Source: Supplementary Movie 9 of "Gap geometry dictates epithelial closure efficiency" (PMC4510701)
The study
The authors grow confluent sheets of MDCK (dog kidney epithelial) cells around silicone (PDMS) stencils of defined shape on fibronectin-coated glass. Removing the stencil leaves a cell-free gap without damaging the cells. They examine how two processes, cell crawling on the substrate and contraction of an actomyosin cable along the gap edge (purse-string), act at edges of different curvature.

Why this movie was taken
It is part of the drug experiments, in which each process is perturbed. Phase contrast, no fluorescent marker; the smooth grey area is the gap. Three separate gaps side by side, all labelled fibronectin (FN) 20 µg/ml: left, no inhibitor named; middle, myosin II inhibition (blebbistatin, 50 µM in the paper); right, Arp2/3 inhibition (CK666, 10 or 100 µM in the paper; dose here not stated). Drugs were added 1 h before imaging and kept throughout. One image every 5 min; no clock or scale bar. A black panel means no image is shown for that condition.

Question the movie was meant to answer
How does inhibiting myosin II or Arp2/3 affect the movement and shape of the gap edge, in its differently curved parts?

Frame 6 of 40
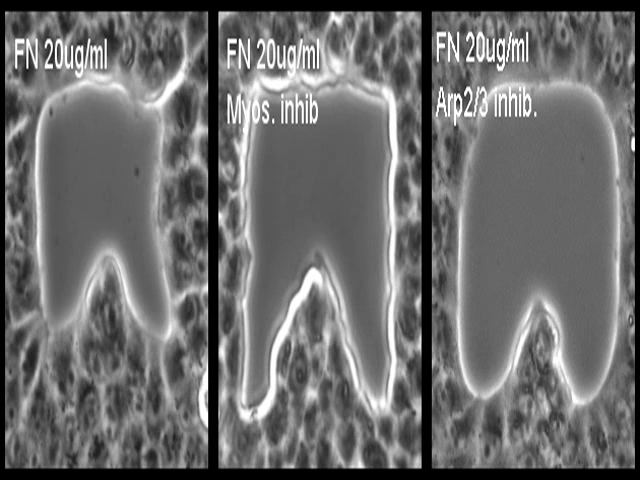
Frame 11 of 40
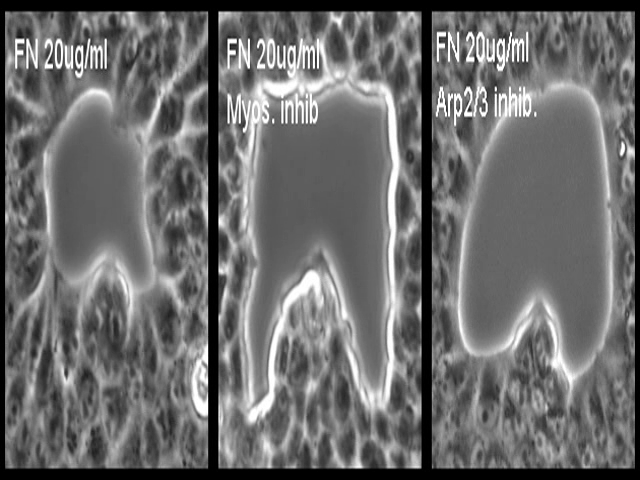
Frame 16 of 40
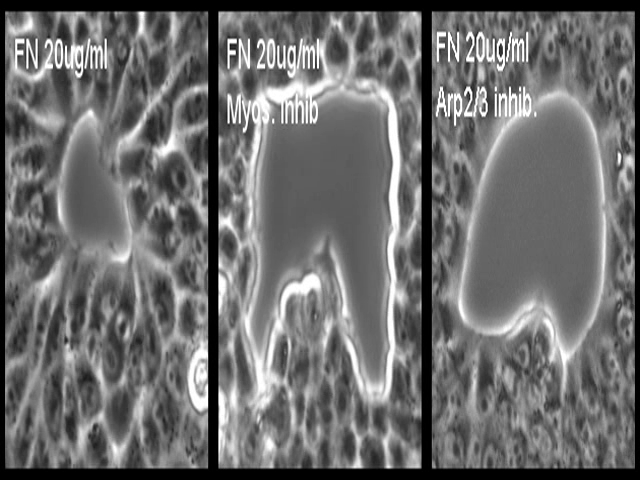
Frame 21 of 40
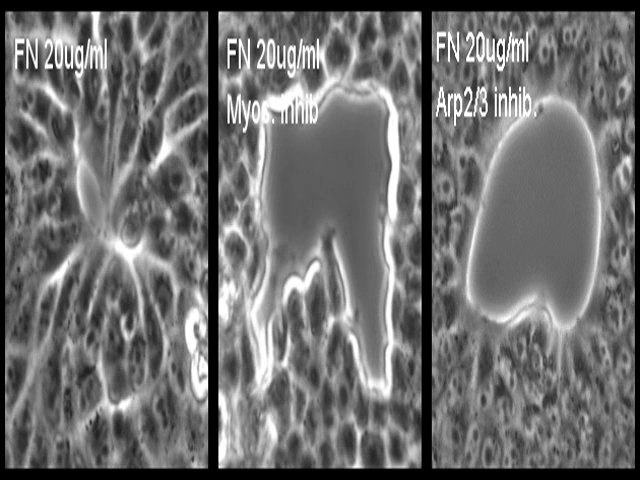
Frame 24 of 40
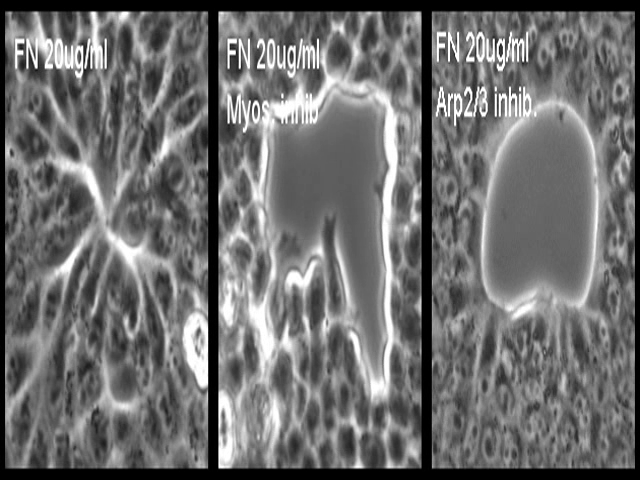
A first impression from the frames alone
Protrusion runs ahead of the cell body: spike, fan on a thin stalk, then a delayed column of cells. Seen: a dark nub at the tongue tip lengthens into a spike, spreads into a fan on a thin stalk (about frames 26-33), then frays and shrinks while the stalk thickens and a second process extends beside it. By frame 40 several elongated cells form a column there. Known: myosin II helps move the cell body and retract the rear. Inference: protrusion and body transport separate under blebbistatin. The advance may then resume by recruiting a neighbouring process or by slow widening of the stalk, so that the convex tip becomes a multicellular finger without effective contractility.

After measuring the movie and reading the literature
One cell stalls behind its front, then slides
In one kidney-cell sheet with its myosin motor blocked, one of four cells followed at the tip of a tongue clearly pushed its front into the gap for about 50 minutes while its body stood still, then its front frayed, its body slid forward, and the cell beside it took over the lead.

A tongue of cells pokes into each gap. In untreated sheets on the same coating the tongue is flattened as the gap closes. With myosin II blocked, the paper reports that the tip crawls forward. The reader asked whether, at that tip, the front runs away from the body.

Two tests come first because they limit the answer. Whether the drug causes the event is untested: no other movie uses blebbistatin. And the idea that front and body separate throughout the tongue came out against: of four cells followed, one shows it clearly, one uncertainly, and two do not.

In the clear case a dark nub sharpens into a spike by frame 18 and a fan by frames 26-33. Between frames 20 and 30 the tip gains about 19 pixels while the body stays in place; its slope is near zero for three smoothings. Drift is too small to explain this. Most of the gain comes in one burst before frame 23, and the tip was already far ahead at frame 18. From frame 31 to 34 the body slides forward and the fan splits, collapsing by frame 35-37.

The description needs correcting. The movie is squeezed about twofold sideways: this gap shape, about square in Fig 1b, is twice as tall as wide here. The 'thin stalk' is a neck perhaps 6-8 um wide. Nor does it simply thicken: a second cell moves up on its left and becomes foremost while the first front shortens. That second cell's body advances overall at about 2 pixels per frame, with a near pause at frames 28-31; the blunt cell moves too. A left-hand cell may repeat the stall, but its front is noisy and specks nearby may be debris.

In the one untreated tongue measured, on more fibronectin, the leader's nucleolus moves all the time. But untreated sheets in Movie 12 also grow spike-like fingers.

The event is seen; its cause is not. Known biology offers one explanation: actin pushes the front while weak contraction moves the rear poorly (PMC3396643). A held rear junction, residual contraction, or ordinary stop-and-go crawling remain open. The paper plots edges only. What is left as new is the order of stall, collapse, slide and change of leader, seen once. Nuclear and membrane labels in several treated and untreated tongues would show whether it recurs and depends on myosin.

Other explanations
(a) Ordinary protrude-stall-slide behaviour of a crawling marginal cell, unrelated to the drug. For: neighbours move; Movie 12 spikes without drug. Against: no such spike in 4 untreated tongues by eye, which close quickly. About 0.25.
(b) Contractility only partly blocked or recovering, so the body slide at f31-34 is residual contraction. For: abrupt, coincides with front collapse. Against: no independent sign. Concerns only the release; overlaps the main reading; about 0.2.
(c) Rear held at a junction and released or carried by neighbours. For: bright base at y 319-321 over f18-28, then 318 (f30) -> 305 (f40), starting to move with the body. Untested; about 0.2.
(d) Phase-halo change at f33-37 altering apparent front and body. Against: base and three smoothings agree. About 0.05.
(e) Display squeeze: accounts for the apparent thinness, not the event.

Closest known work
Nearest opened: PMC4510701 (source): same tip advance under blebbistatin, edges only. PMC3396643 (opened by keyword): protrusion is actin-driven, myosin II is most evidently needed for rear retraction and adhesion maturation, and blebbistatin turns flat lamellipodia into ruffles; fits the fraying front, single-cell cytoskeleton work. PMC6635457 (opened by keyword): myosin II supports persistent protrusion and periodic edge retraction; no gap or leader change. PMC6110746 (abstract opening only): followers elect leaders at an epithelial wound margin. Three likely prior papers were not in the open collection, so earlier reports in blebbistatin-treated epithelial margins cannot be excluded. What is left as new: only the order stall, front collapse, slide, neighbour takes lead, seen once.

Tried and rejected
Thin stalk as a literal thread: rejected, sideways squeeze. Stalk widening by the same cell as main process: rejected, lane switches cell at f35-36. General body arrest under blebbistatin: rejected, 2 of 4 cells moved. Drift as cause: rejected. Failed measurements: tip detection at f6-17 and f38-40; dark threshold found nothing at f8-15, so early positions are from kymographs; base detector returned its search limit at f8-12; FN 40 front detection was unreliable, so only its nucleolus is used. Roundness of the Arp2/3 gap as a check of the squeeze gave 1.76-2.75, not constant, so the squeeze rests on the stencil shape instead. Movie 12 is not a same-scale, same-interval control.

